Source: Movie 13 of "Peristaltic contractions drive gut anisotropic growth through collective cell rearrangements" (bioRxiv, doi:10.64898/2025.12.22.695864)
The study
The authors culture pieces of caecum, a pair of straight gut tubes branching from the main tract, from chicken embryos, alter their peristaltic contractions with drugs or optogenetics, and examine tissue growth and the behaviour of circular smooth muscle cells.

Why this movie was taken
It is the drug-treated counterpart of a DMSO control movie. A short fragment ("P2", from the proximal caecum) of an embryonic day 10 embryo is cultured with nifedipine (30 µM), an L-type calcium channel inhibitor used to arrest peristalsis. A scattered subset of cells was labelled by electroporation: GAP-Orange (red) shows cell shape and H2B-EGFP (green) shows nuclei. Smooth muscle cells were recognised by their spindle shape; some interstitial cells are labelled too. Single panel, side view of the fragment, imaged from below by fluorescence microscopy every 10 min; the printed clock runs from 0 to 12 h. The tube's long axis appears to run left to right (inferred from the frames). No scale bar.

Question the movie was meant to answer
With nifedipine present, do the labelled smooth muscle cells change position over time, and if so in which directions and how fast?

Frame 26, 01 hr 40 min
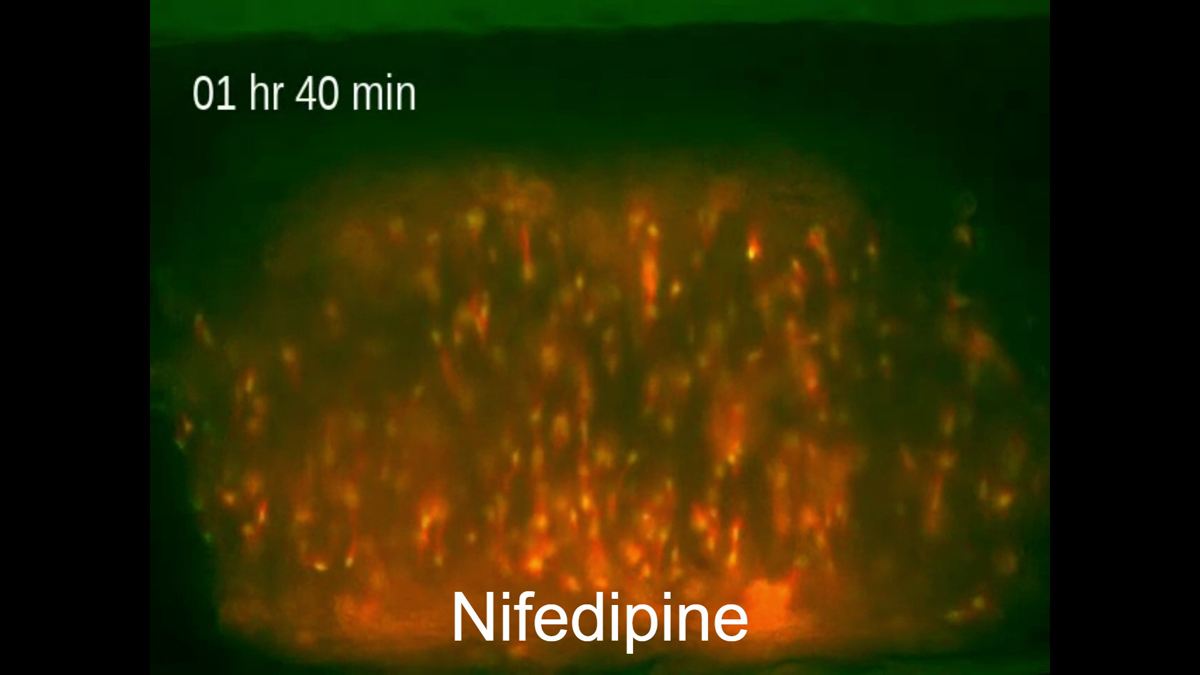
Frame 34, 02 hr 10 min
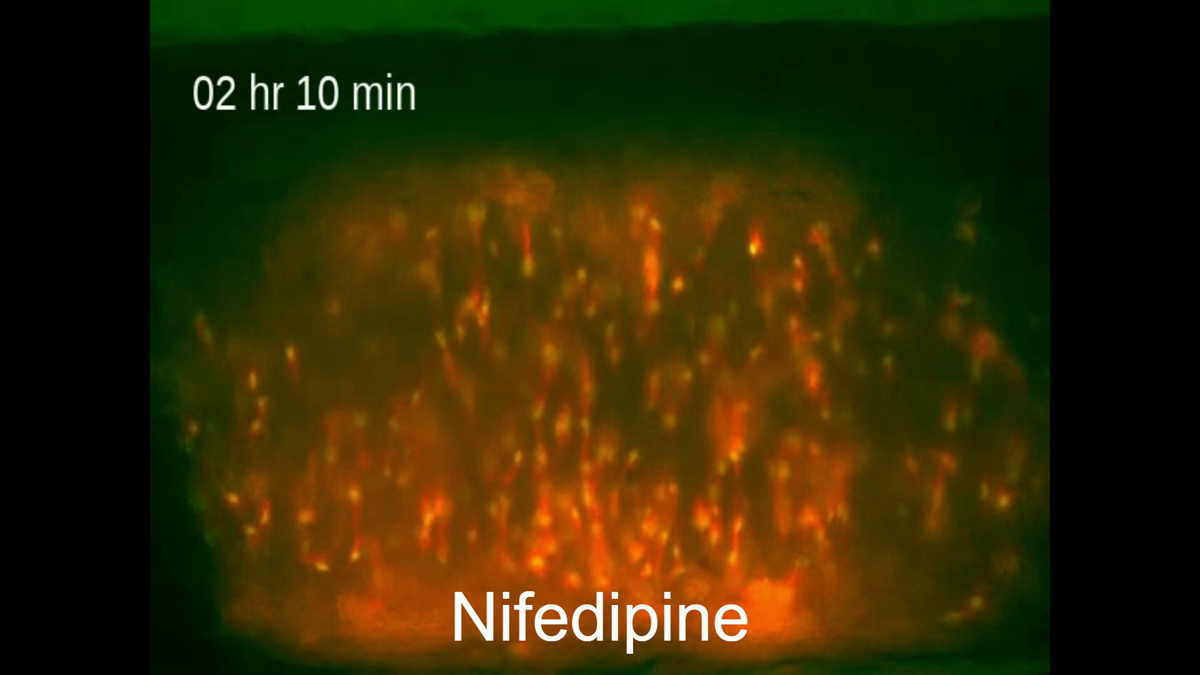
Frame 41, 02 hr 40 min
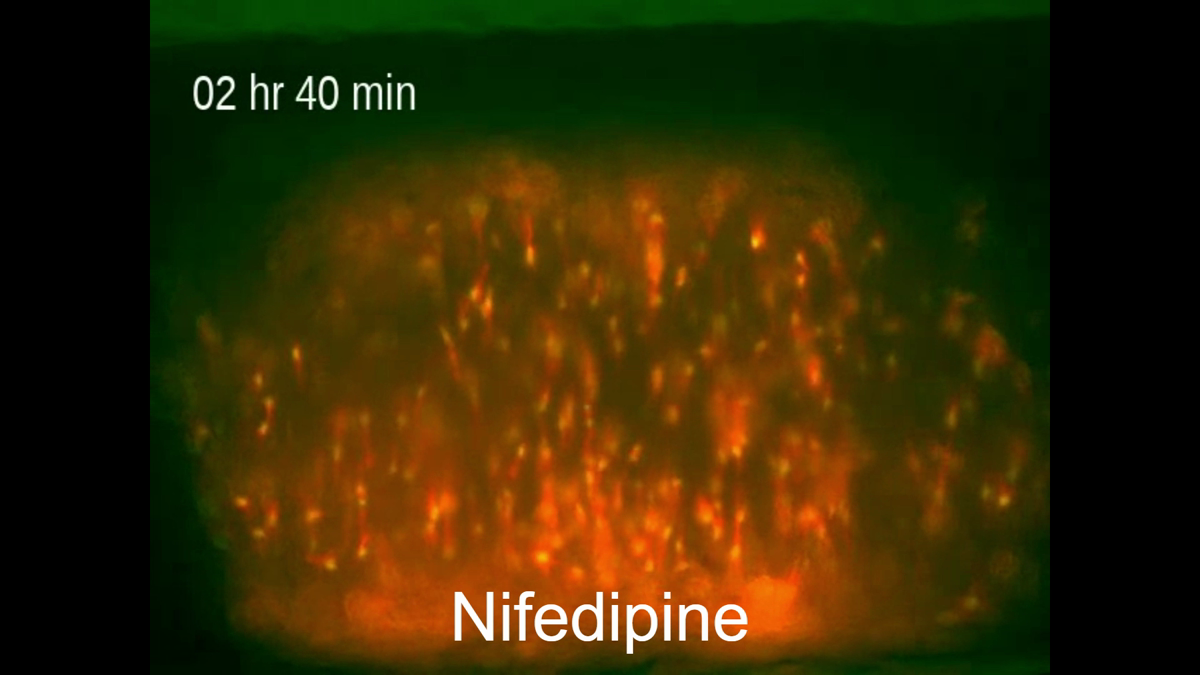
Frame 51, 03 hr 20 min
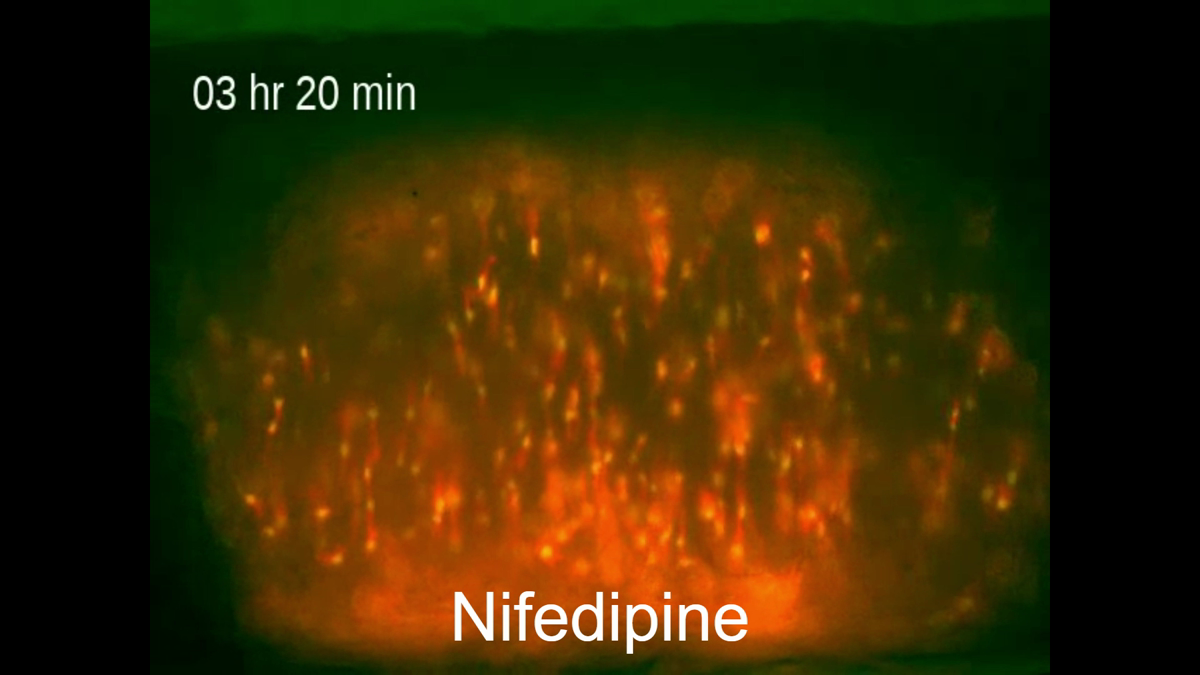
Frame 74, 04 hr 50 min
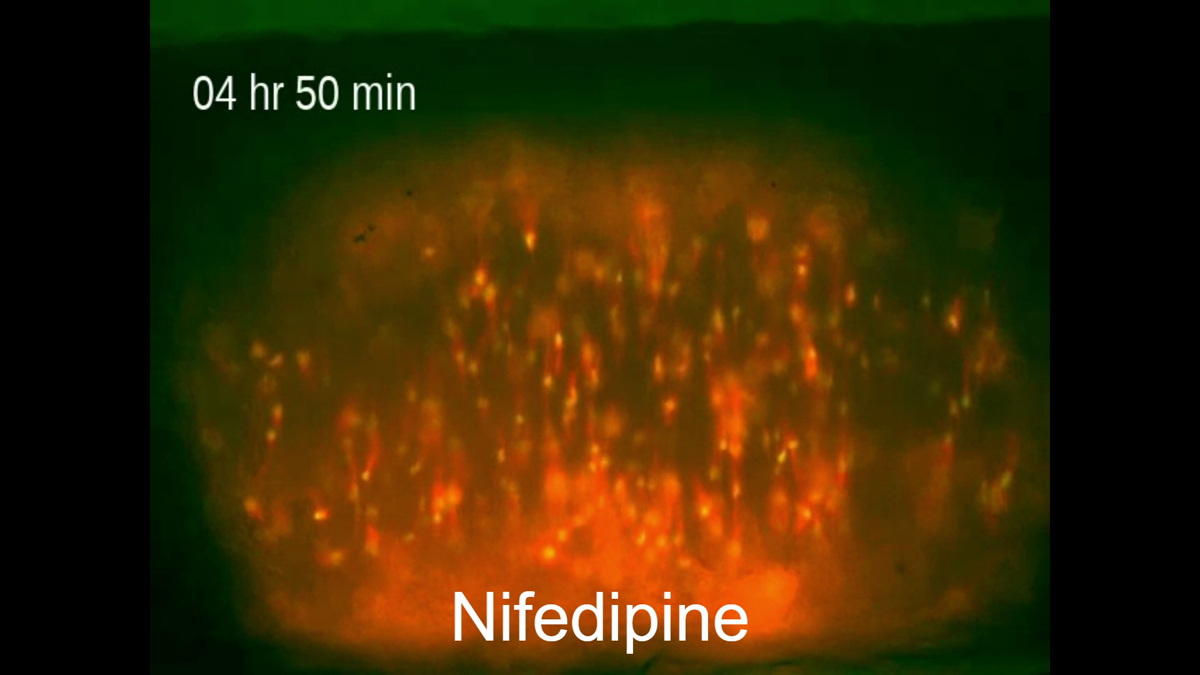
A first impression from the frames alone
Circular-layer cells divide mainly around the tube while peristalsis is blocked. Seen: rounded or bar-shaped H2B-EGFP chromatin becomes paired nuclei lying mainly along the circumference, one pair obliquely. The clearest case forms a bar across a circumferential GAP-Orange spindle at 2 h 30 min and two spots at 2 h 40 min. Known: in many tissues, cell elongation and tension bias spindle orientation. Inference: ongoing contraction does not seem necessary to orient division. Resting cell shape or matrix may be enough, so new cells would be added to girth unless something later redistributes them along the axis. The sample is small and side-view focus limits certainty. Muscle identity rests on spindle shape alone.

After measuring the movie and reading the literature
Gut muscle cells divide around the tube
With gut contractions blocked by nifedipine, eight of eight cell divisions identified in one embryonic chick caecum fragment ran mainly around the tube, which the source paper already reports and plots; its own example movie shows this movie's clearest cell.

What could not be tested comes first. This side-view movie gives no 3D angles, no muscle stain and no change of tension or cell shape, so it cannot show what orients division. An automatic count also failed: the detector found 88 events forward and 77 with time reversed, both skewed towards the circumference. The evidence is therefore a set of divisions recognised by eye.

That set is consistent. Eight of eight divisions in this nifedipine fragment lie at 60° or more from the tube axis, seven of them at 75° or more when they first split. In the clearest, a tilted nucleus becomes a narrow bar across a red spindle at 2 h 30 min and two similar spots ten minutes later, at 82°. Two more cells show the same bar-to-pair change. No axial division was recognised; the two bright low-angle hits were a focus jump and a blurred blob. One pair was oblique, dipping to 62°. In the DMSO fragment one clear and one probable division were circumferential, and one side-by-side hit near 7° stayed unclear.

The finding belongs to the source paper. Its abstract and results state that circular smooth muscle cells divide around the circumference independently of peristalsis. Fig. 4d shows an example per condition, and Fig. 4e plots angles almost wholly at 75-90° in both. The match is closer still: Movie 15, the published nifedipine example, is the very cell the first reader singled out, matching frame 39 at 0.94 in the same place. It adds no independent support. Movie 14 is likewise a division in Movie 12.

The explanation I favour is the familiar one, that a cell long around the tube divides along its length. In six of six cells measured, the first division axis lay within about 7° of the local membrane axis beforehand. Elongated cells in 3D collagen do the same, and the alignment can arise without a fixed adhesive cue. This is correlation only: resting tension would point the same way, and tension can orient division by itself in flies (abstract only).

The reader's idea that such divisions add girth unless later redistributed is the paper's two-step model. The paper's nifedipine fragments do widen, but the link is not measured here. One pair that swings back after dividing is the only unreported detail, and it is a single case near the resolution limit. The result is real, already published and plotted, and scores low as a discovery.

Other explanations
1. Different nuclei coming into focus or overlapping: explains many automatic hits (77 reversed against 88 forward). It does not explain A, D and F, where one bar gives way to two similar spots in one 10 min step. About 0.03 for A; about 0.15 for each weaker case (C, E, H).
2. Resting tension or matrix anisotropy, rather than cell shape, sets the axis: not separated by any measurement here, because both would lie along the circumference. About 0.3.
3. Projection: radial divisions would look short in side view and be missed. About 0.3 that it narrows the spread; about 0.05 that it creates the circumferential preference, since axial divisions should be visible and none was recognised in the nifedipine fragment.
4. Selection by eye favours clean vertical pairs: about 0.15 that a substantial oblique or axial minority was missed. The one unclear 7° hit in DMSO and the 62° dip of B count towards it.
5. At least one of the eight is an interstitial cell: about 0.3; the paper notes such labelled cells.

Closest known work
Nearest: the source preprint 10.64898/2025.12.22.695864 (opened): same finding, same experiment, partly the same cell. What is left as new: only the approximate agreement with each cell's own tilt (6 cells) and one pair that swings after dividing.
PMC4872764 (passages opened): tumour cells in 3D collagen stay elongated in mitosis and divide along the long axis. Same principle; different cells, no organ.
PMC7521479 (opening read): HeLa experiments and a model in which spindles align with the interphase long axis without a fixed cue. Culture only.
PMC8664829 (passages opened): mouse gut, fixed spindles scored radial or longitudinal, fewer longitudinal in the mutant; not live circular muscle.
PMC2649445 (abstract in search only): forestomach epithelium divides along the head-tail axis; different layer and axis.
PMC6302072 (abstract in search only): tension orients division independently of shape in Drosophila; supports rival 2.

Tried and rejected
Automatic one-to-two peak detection as a census: rejected, since time reversal gives nearly as many hits with a similar skew; it recovered A, B and D and led to G and H. Movie 15 as an independent repeat: rejected, same cell. Automatic angles for Movies 14 and 15 first failed with a memory error, then ran on smaller images: 86° and 88° in Movie 14, 81° and 87° in Movie 15. A DMSO against nifedipine comparison of angles: not made, too few clear DMSO divisions.

